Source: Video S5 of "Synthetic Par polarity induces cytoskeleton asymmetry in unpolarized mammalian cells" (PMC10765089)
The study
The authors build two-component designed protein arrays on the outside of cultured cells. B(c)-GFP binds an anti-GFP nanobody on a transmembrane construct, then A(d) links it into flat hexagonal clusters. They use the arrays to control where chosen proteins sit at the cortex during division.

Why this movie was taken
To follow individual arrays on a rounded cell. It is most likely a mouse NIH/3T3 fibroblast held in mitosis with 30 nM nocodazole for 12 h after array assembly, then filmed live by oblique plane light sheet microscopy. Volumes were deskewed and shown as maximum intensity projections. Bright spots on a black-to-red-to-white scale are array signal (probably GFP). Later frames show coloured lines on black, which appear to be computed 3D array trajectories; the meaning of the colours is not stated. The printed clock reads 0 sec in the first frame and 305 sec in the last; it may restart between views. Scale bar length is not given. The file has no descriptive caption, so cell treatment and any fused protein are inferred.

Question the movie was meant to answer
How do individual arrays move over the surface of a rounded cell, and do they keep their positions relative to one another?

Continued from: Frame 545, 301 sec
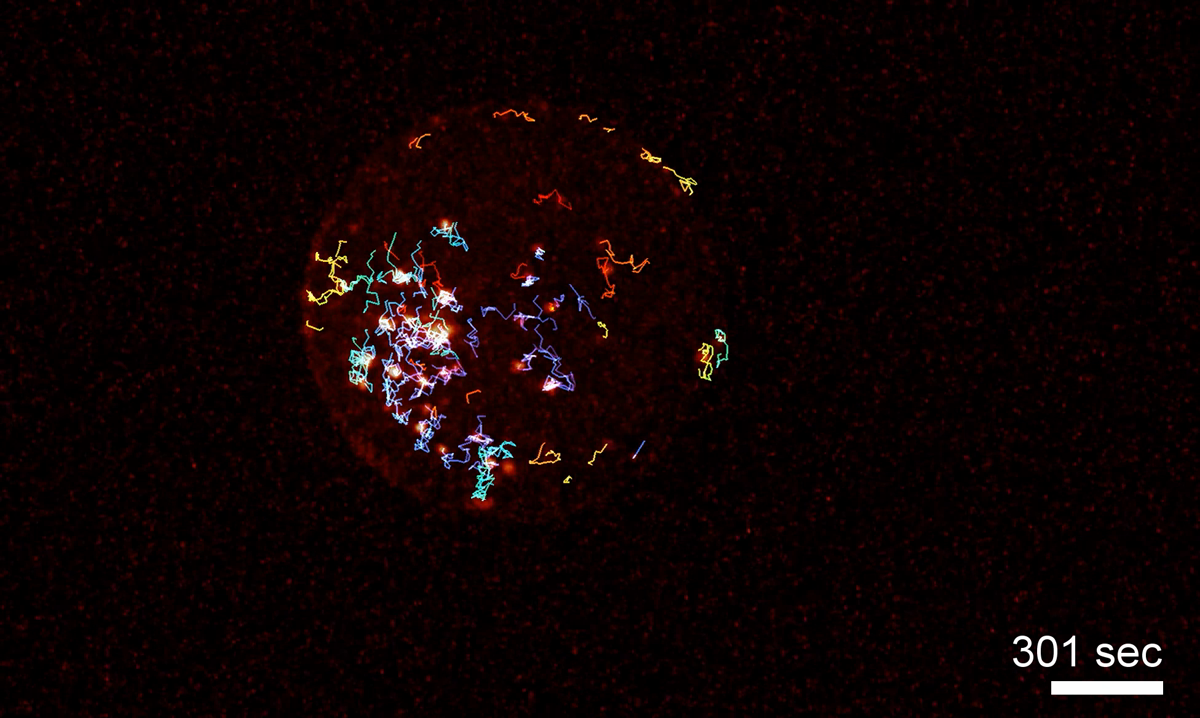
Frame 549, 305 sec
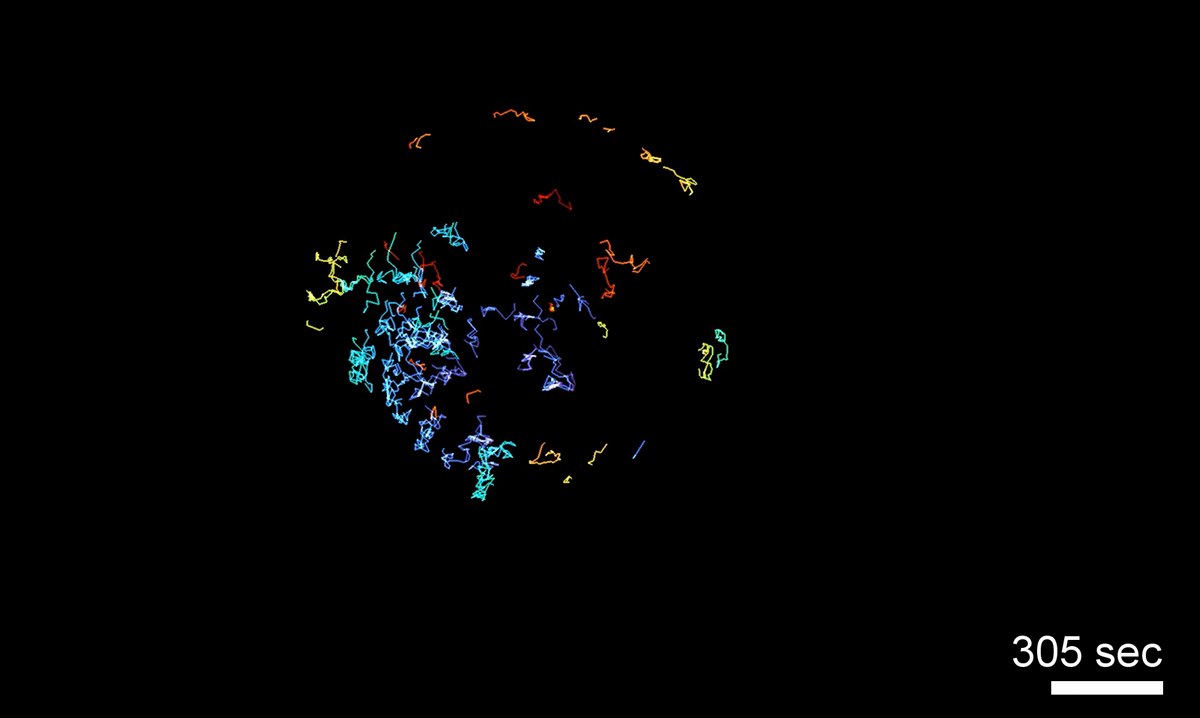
The tracks, shown with the arrays' fluorescence removed, summarise about five minutes of movement; the last clock step adds nothing, because no new image of the arrays is shown. Most arrays fold their paths into knots spanning roughly 5–13% of the cell's diameter, and no clear track carries an array from the crowded region to the sparse one. That fits slow, restrained wandering rather than sustained flow. Knots at the lower edge and on the crowded side are both stretched up and down, which supports a shared back-and-forth shift of that side beneath the individual motion.

The track colours probably encode depth: arrays near the outline share intermediate values, while those nearer the middle fall at either extreme. If so, the arrays trace a shell with two faces, and a few opposite-face arrays lie behind the crowded group, so some apparent contacts there were only overlap.

Short tracks on the dimmer face probably reflect patchy detection, so they do not show that arrays there are less mobile.

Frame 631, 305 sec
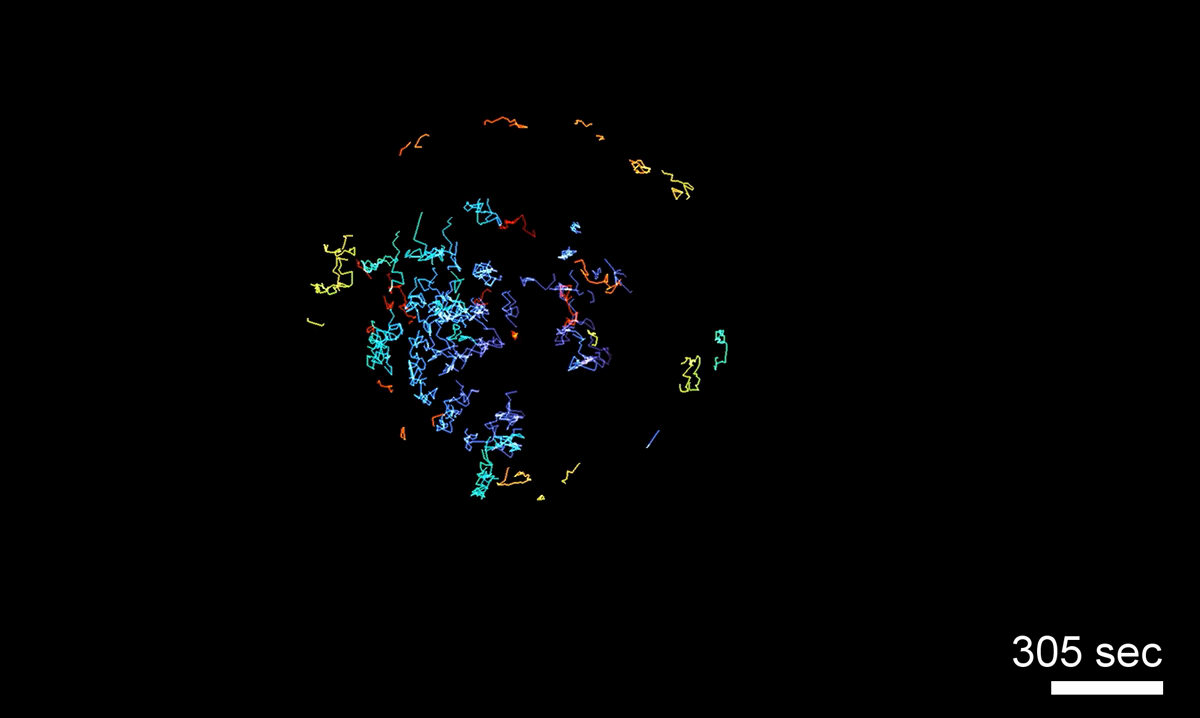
The cell gives no new evidence of movement: the clock stays at 305 s, so the tilting view shows finished tracks from a new angle. Tracks I assigned to the two faces slide smoothly in opposite directions, while most tracks near the outline shift less. This strongly supports the depth reading and arrays wandering on a shell. Several far-face tracks slide out from behind the crowded group, so those arrays were never its neighbours.

Most knots remain compact from this angle, favouring restrained movement, although the modest tilt cannot exclude some hidden travel. The far-rim pair opens apart, showing that its members lie at different depths. My earlier "spacing kept" therefore described only their projected spacing and is weaker evidence for local flow.

One short track well inside the outline has an intermediate depth value and shifts only about a quarter as far as either face. It belongs to the dim spot that also lagged at mid-depth when the zero-second volume was tilted, so it marks real signal inside the cell, not merely a tracking error. An array taken up into the cell is one explanation; most arrays still fit the surface.

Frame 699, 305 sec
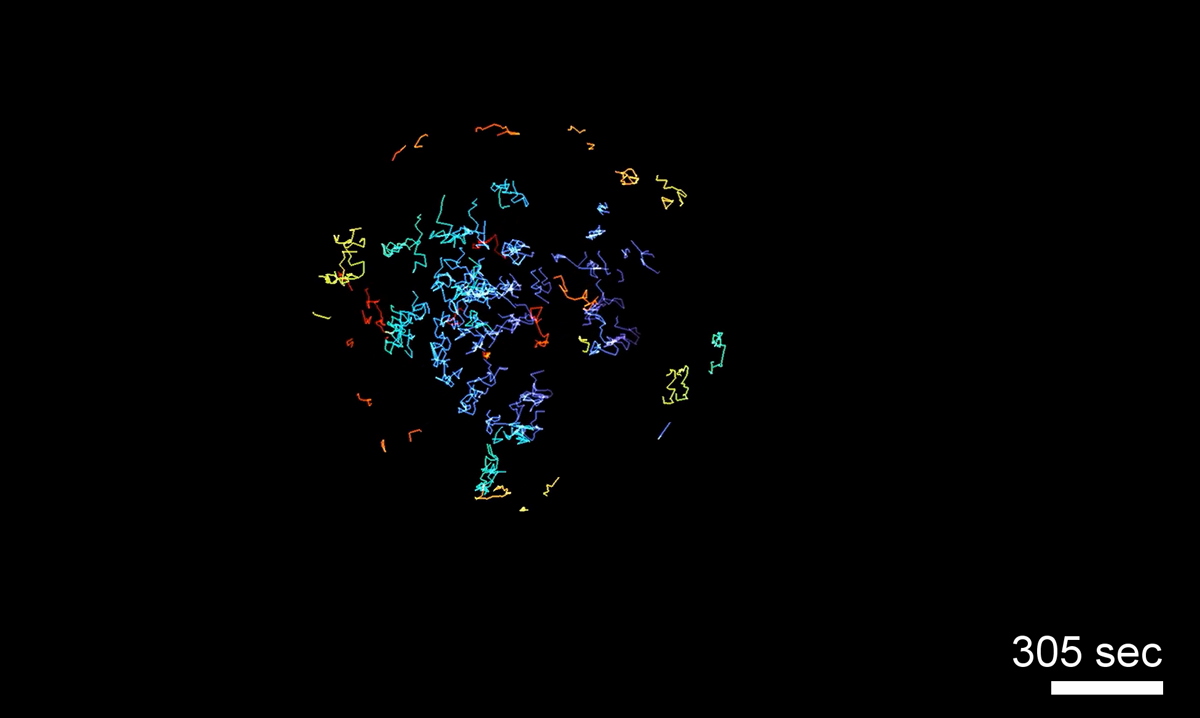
The arrays are not moving here: the clock stays at 305 s while the tilt continues, so only the view of their finished tracks changes. The cell's two faces separate further. A far-face track beside the upper crowded group slides away from its near-face neighbour and then crosses behind other tracks, so those arrays were never in contact.

At the rim, many tracks run along the outline rather than across it, as expected for arrays that wander within the membrane but seldom leave it. The up-and-down stretch I used as evidence for a shared back-and-forth shift is therefore weaker on the crowded side, where the outline itself runs that way.

The short inner track again shifts far less than either face, strengthening the case that its spot lies inside the cell. Uptake of an array is possible, but free GFP taken up into a vesicle would look the same. Most knots stay compact, still favouring restrained surface wandering.

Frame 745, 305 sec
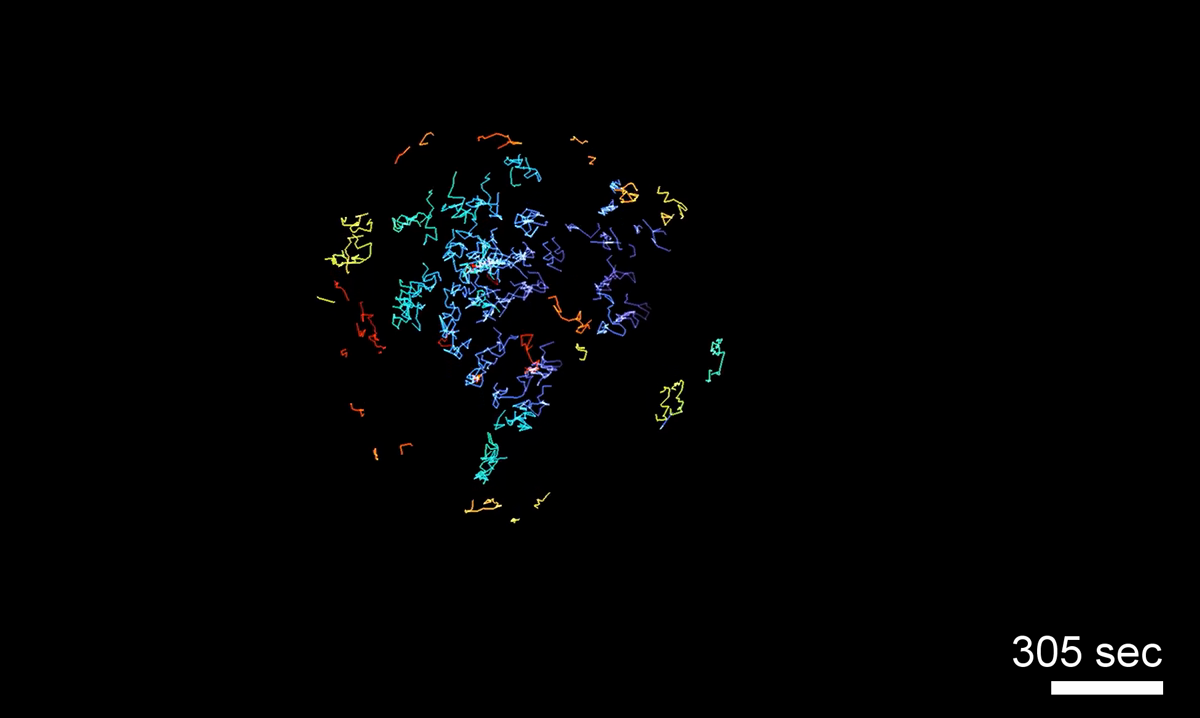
The arrays do not move here: the clock stays at 305 s while the tilt continues, so only the view of their finished paths changes. The cell's two faces keep sliding oppositely, now mostly up and down, and this brings new overlaps. A near-face pair meets a deeper knot beside the upper rim, and far-face tracks cross behind the lower string. At the lower edge, two tracks that overlapped pull apart. None of these is contact in the membrane.

Most knots, including the elongated one at the lower edge, keep much the same extent. This still favours slow wandering over long hidden excursions along the line of sight.

The short inner track again moves little, so it is probably at mid-depth, inside the cell, with uptake unproven. One short, straight track near the lower rim moves with the near face and against the far-face tracks beside it. It shifts roughly as far as a near-face array that close to the rim should, so it fits the shell and may be a dim array on the sparse side. A single straight segment holds few detections, however, so a chance link cannot be excluded.

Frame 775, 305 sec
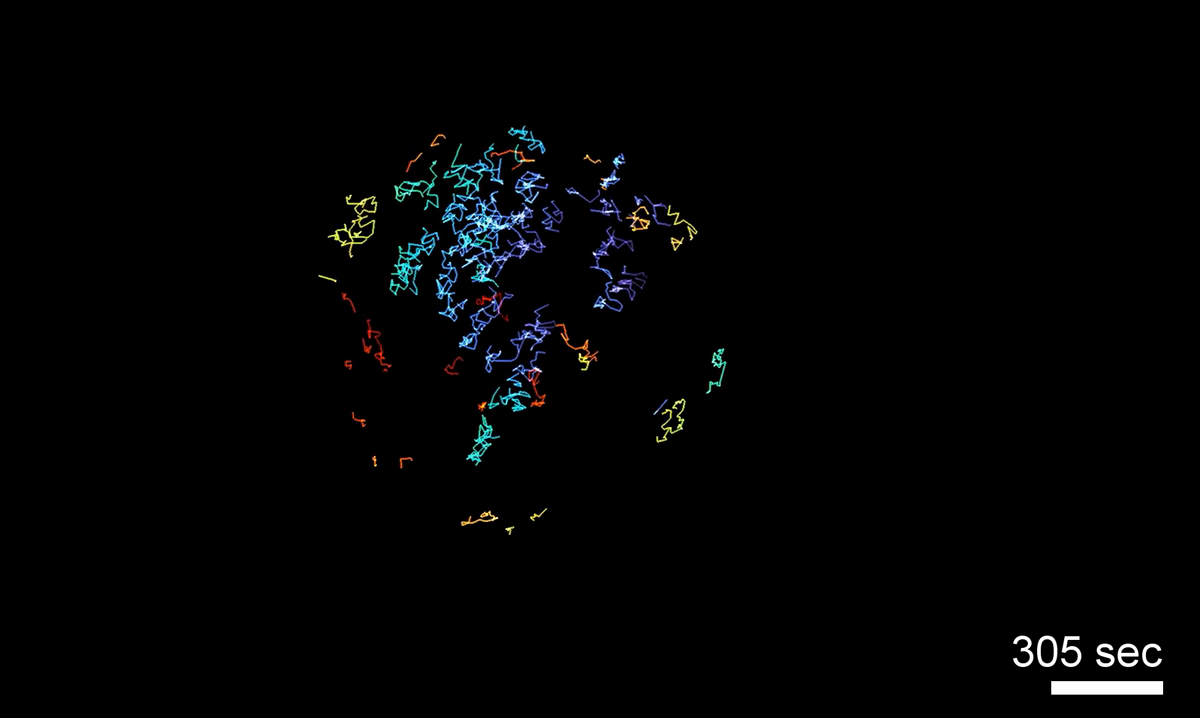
The arrays still do not move: the clock stays at 305 s, and the tilt continues to carry near-face tracks upward and far-face tracks downward. The near-face pair that met a deeper knot beside the upper rim now pulls clear of it, while that knot slides toward other near-face tracks. A far-face track also emerges from behind the crowded group, into the gap above the lower string. These arrays were neighbours only in projection.

Tracks with the same intermediate colour now rise at one rim and sink at the other, so the colours probably record depth in the original view. That slightly weakens my use of colour to judge current depth; direction of shift is the better guide.

The short inner track again moves little, and a far-face track now overlaps it without contact. The straight track near the lower rim crosses a deeper rim track and rises with the near face, as a surface array there should, though it still holds too few detections to be sure. Most knots stay compact, again supporting restrained wandering.

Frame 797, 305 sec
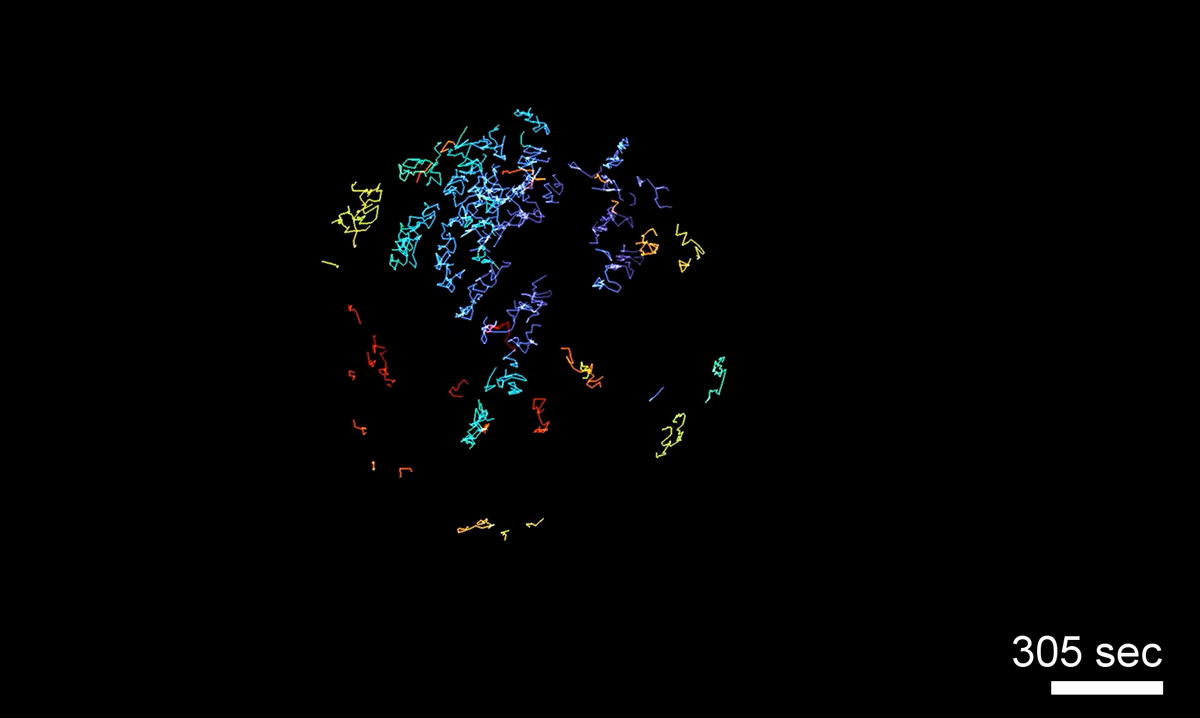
The arrays still do not move: the clock stays at 305 s, and the tilt keeps carrying near-face tracks upward and far-face tracks downward. One far-face track slides behind the lower string as another slips clear of it, and a third passes behind the knot at the lower edge, so none of these is contact in the membrane. The short inner track again lags while the far-face track overlapping it slides on, which supports a mid-depth position without showing uptake.

Most knots stay compact from this angle too, and the crowded arrays increasingly look like a cap on one side of the shell. Restrained wandering probably explains why that cap persists. If the cell is 15–20 µm wide, each knot spans roughly 1–2 µm after five minutes. Diffusive spread ten times farther takes about 100 times longer, so evening out the arrays would probably take hours. How the cap formed is not shown here. In another movie of this study, arrays spread over an adherent cell gather into a cap within about ten minutes as trypsin rounds it, so transport during or soon after rounding is a plausible origin.

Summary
The arrays on this rounded cell wander slowly and locally without losing their overall pattern. Each is a B(c)-GFP/A(d) lattice, probably held by many transmembrane anchors above the actomyosin cortex. Membrane drag and cortical contact could both restrain it, but the movie does not separate them. Tilting the 0 sec volume shows the arrays lie mostly on a shell, crowded on one face and sparse on the other.

The tilt ends before the clock starts, so all motion from 0 to 305 sec is real. Until about 89 sec, many crowded-face arrays drift together by 6–7% of the cell's diameter while some neighbours spread or change order; the outline shifts only about 2%, and the clearest far-face arrays about 1% in that direction. From 89 to 131 sec, crowded-face arrays and, less so, the outline shift sideways, probably partly whole-cell drift. By 301 sec many arrays have wandered partly back. At 305 sec most tracks are knots spanning 5–13% of the diameter, and tilting shows most stay compact in depth. The crowded region persists throughout, although probable bleaching (about 40% of the haze) hides some dim arrays.

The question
The movie answers partly. Individual arrays make short, folded excursions over the surface, with shared drift on top. Neighbours do not keep fixed spacing: between 0 and 97 sec the two upper crowded-face arrays spread by about half, and by 237 sec the lower string has rearranged. The coarse pattern, crowded versus sparse, does survive to 305 sec. The tracked frames at 131–301 sec show the motion best, and the tilting 305 sec views show that several apparent contacts were only overlap. Turning about the cell's centre cannot explain the shared drift alone, because the far face does not mirror it, but cortical movement, diffusion and some pivoting are not fully separated. One cell also cannot show how general this is.

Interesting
1. The crowded cap outlasts the recording. Slow wandering could preserve a pattern made earlier. In another movie of this study, arrays gather into a cap within about ten minutes as trypsin rounds a spread cell, so rounding is a plausible origin. I am fairly sure the cap persists, unsure how it formed here. Filming from A(d) addition through rounding, with labelled cortex, would show when it forms.

2. Crowded-face arrays drift together, then partly return, while far-face arrays do not mirror them. A cortex shifting back and forth on one side fits best; I am fairly sure the motion is shared, less sure of its cause. Imaging arrays with labelled cortex and chromosomes, subtracting 3D rotation and inhibiting myosin II would test it. Comparing array mobility after actin disruption would test cortical restraint.

3. A dim spot sits at mid-depth: it lags both when the 0 sec volume is tilted and when its finished track is tilted at 305 sec. It is therefore probably real signal inside the cell, and could be an array taken up; in other cells, cross-linking surface receptors can trigger their uptake (PMC9974993). I am fairly sure of its depth, unsure what it is, because GFP taken up into a vesicle would look the same. A membrane-impermeant GFP quencher or an endosome marker would test it.

